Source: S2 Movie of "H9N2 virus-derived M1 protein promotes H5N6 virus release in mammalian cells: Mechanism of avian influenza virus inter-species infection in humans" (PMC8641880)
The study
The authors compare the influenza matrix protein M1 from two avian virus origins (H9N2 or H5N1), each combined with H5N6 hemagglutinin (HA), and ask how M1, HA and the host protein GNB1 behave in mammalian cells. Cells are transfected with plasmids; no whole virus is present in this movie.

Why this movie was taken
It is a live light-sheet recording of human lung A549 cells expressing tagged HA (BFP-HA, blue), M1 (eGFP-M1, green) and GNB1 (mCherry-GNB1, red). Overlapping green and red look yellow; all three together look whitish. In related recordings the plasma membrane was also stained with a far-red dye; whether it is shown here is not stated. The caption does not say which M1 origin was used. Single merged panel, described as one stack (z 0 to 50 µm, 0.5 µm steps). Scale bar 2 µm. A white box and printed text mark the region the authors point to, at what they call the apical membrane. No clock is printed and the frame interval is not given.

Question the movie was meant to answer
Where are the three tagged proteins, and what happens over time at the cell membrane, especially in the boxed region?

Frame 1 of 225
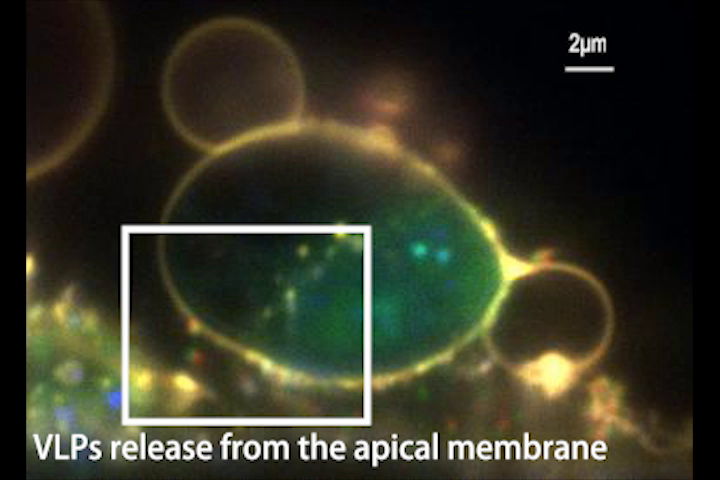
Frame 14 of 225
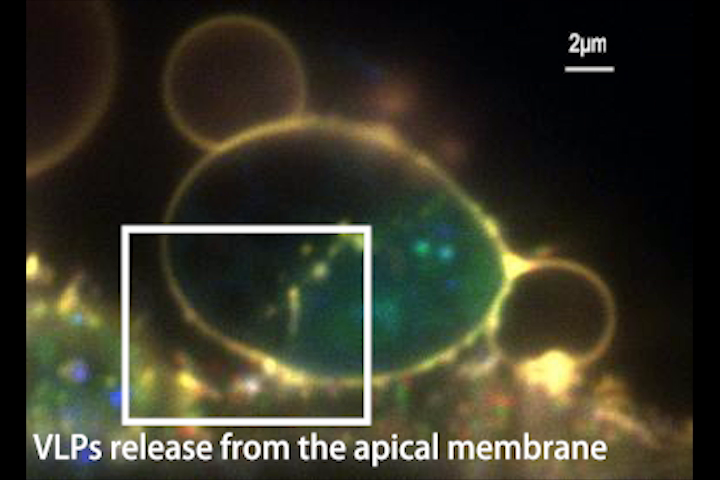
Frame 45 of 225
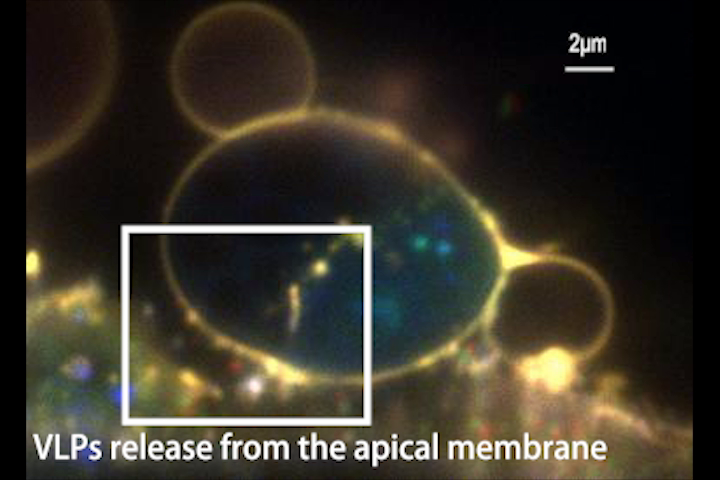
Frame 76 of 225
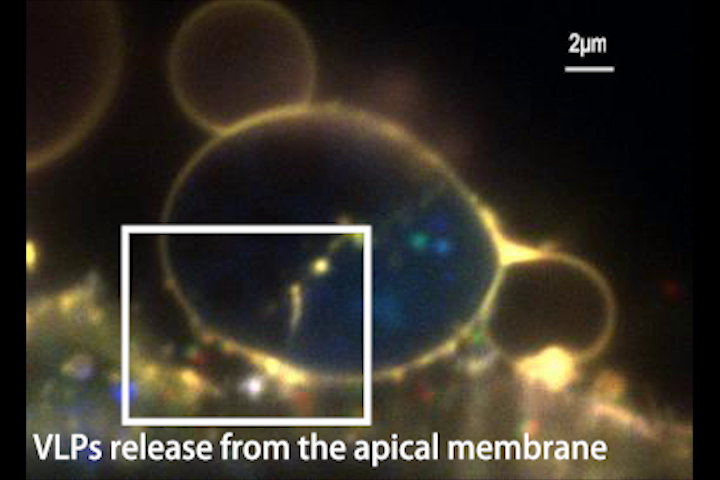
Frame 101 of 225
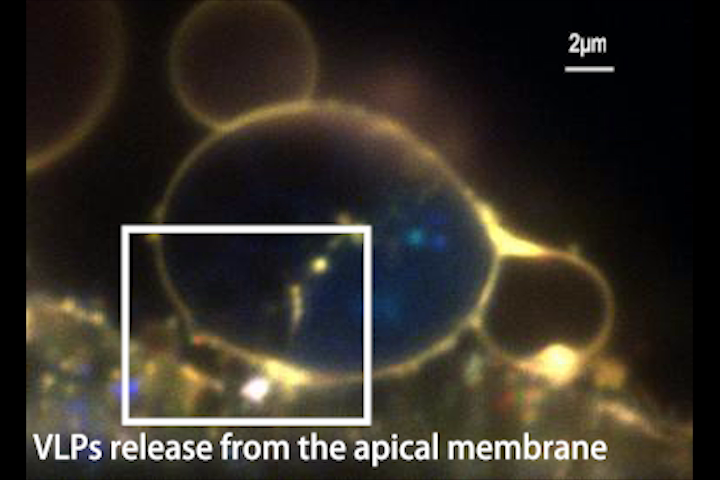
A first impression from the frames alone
A long-lived border confines HA and soluble-looking M1 to one side of what looks like a single oval. Seen: HA haze and early M1 fill only the side toward the right-hand bleb, and the other side never fills in although M1 drains. M1–GNB1 beads, and at times a thin line reaching the lower rim, lie along the border. Known: freely soluble protein should even out across a few micrometres in seconds, although the frame interval is unknown. Inference: this may be two fused-looking blebs with a septum, a gel-like or organelle-filled cytoplasm beside a clear bleb, or two bodies overlapping in depth. Late puncta in the M1-poor side weaken the idea that the beads form the wall, but the HA border remains.

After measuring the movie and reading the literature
One-sided viral protein haze beside a dark region
In one swollen human lung cell making flu proteins, a haze of viral protein stays on one side of a line of bright beads throughout the recording; the dark side may be a clear membrane blister against the packed cell body, but the movie cannot test whether anything blocks the proteins from crossing.

The decisive tests cannot be run on this file: there is no z-stack, no membrane, actin or ER channel, no photobleaching and no stated frame interval. What follows is therefore a confirmed picture with an untested cause, from one cell in one movie.

The 225 frames hold 36 distinct images. Aligned to the bead strand, HA is at least 1.48 times brighter just right of it than just left in 36 of 36 time points. M1 shows a smaller step in 32 of 36, fading to 1.15 at the end. GNB1 exceeds 1.2 in none of 36. This argues against a pure focus or shadow step at the strand. It does not remove all optical doubt: red is also higher far to the right, 30 against 21 early, GNB1 has little interior signal, and a neighbouring cell region brightens about twofold in every channel.

The shape does not settle the cause. A thin line at times joins the lower bead to the rim, as a septum might. Toward the upper rim the border is only a broad ramp, as the edge of a sloping body might be. The beads move 13 to 22 pixels, but bead glow made border fits unstable, so I cannot say that the border moves with them.

The idea that M1 drains while the other side never fills is not a barrier test. Left green also falls, with time constants of 5.3 to 5.6 time points against 6.2 just right of the strand; the far right is slower, 7.3. Stray light, bleaching and exchange could each explain this. HA is a membrane protein and M1 binds membranes, so rapid evening out should not be expected.

My preferred reading, about even odds, is a clear bleb against an HA-rich cell body, with beads on its edge. One body in S1 Movie has this layout: a blue-rich body, an arc of puncta and a fainter dome outside. That view is a saturated projection. In Fig 6B, one of two cells has HA and M1 in only part of the section, but the H9N2 dome is filled with HA and so goes against a general rule. Puncta appearing late in the dark side also count against an empty bleb.

The passages read in the paper do not mention the border. The nearest opened work reports an abrupt protein difference between bleb and cell body, of opposite sign and transient. What is left as new is one undissected example.

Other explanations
1. Two separate bodies overlapping in depth: about 0.2. For: upper ramp, blurred late puncta. Against: one continuous-looking rim. Needs a z-stack; not available.
2. Membrane septum between two blebs within one outline: about 0.1. For: thin line to the lower rim, lasting step. Against: no line toward the upper rim. Needs a membrane channel; not available.
3. One open cytoplasm with gel-like or ER-packed material on one side: about 0.12. For: HA is a membrane protein, so its haze may be ER and not free to spread (established knowledge); ramp at the top. Against: M1 shares the step, though M1 binds membranes too. Needs photobleaching or an ER dye; not available.
4. Optical or display artefact (stray light, autofluorescence, compression): about 0.08. For: blue has compression blocks and does not bleach; far-right red is also higher; a neighbour brightens 1.8-2.2-fold in all channels. Against: near the strand blue and green step but red does not.

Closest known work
Nearest: PMC13083957 (passages opened): CaMKII-Mena assemblies excluded from the actin meshwork collect in expanding blebs, giving an abrupt protein difference between bleb and cell body. Same: protein step between bleb and cell body. Differs: enriched in the bleb, transient, tested by experiment. What is left as new: only a single example with the opposite sign (HA and M1 low on the presumed bleb side), lasting the recording, with M1-GNB1 beads along it.
PMC7817837 (passages opened): cytoplasm fluidity differs between expanding and retracting blebs; no viral proteins.
PMC13008352 (passages opened): pressure differences last minutes in cytoplasm; injection lifts large blebs off the cortex; pressure, not protein.
PMC3989058 (passages opened): review; membrane can peel from cortex and a new bleb lacks F-actin.
PMC13213987 (abstract only): invaginations at the bleb base collect membrane proteins; a lead for the beads.
PMC6946661 (abstract only): influenza light-sheet, unrelated to a border.

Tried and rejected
Frame differencing ran out of memory, then revealed held frames. Erf fits of border width and position were unstable, so only plateau ratios are used. The left-rim exponential fit failed. Scale-bar detection printed nothing, so no sizes in micrometres. Equal near-strand decay rates were rejected as a crossing test. My earlier claims that the border follows the beads, and that red excludes all optical causes, were withdrawn: the first was not independently measured and the second is contradicted by the far-right red excess. Polar rim view not decisive because neighbours touch the rim. Eight searches (20-23, 28, 29, 33, 37) surfaced no report of an influenza-protein border inside a bleb; that is limited to title and abstract words.

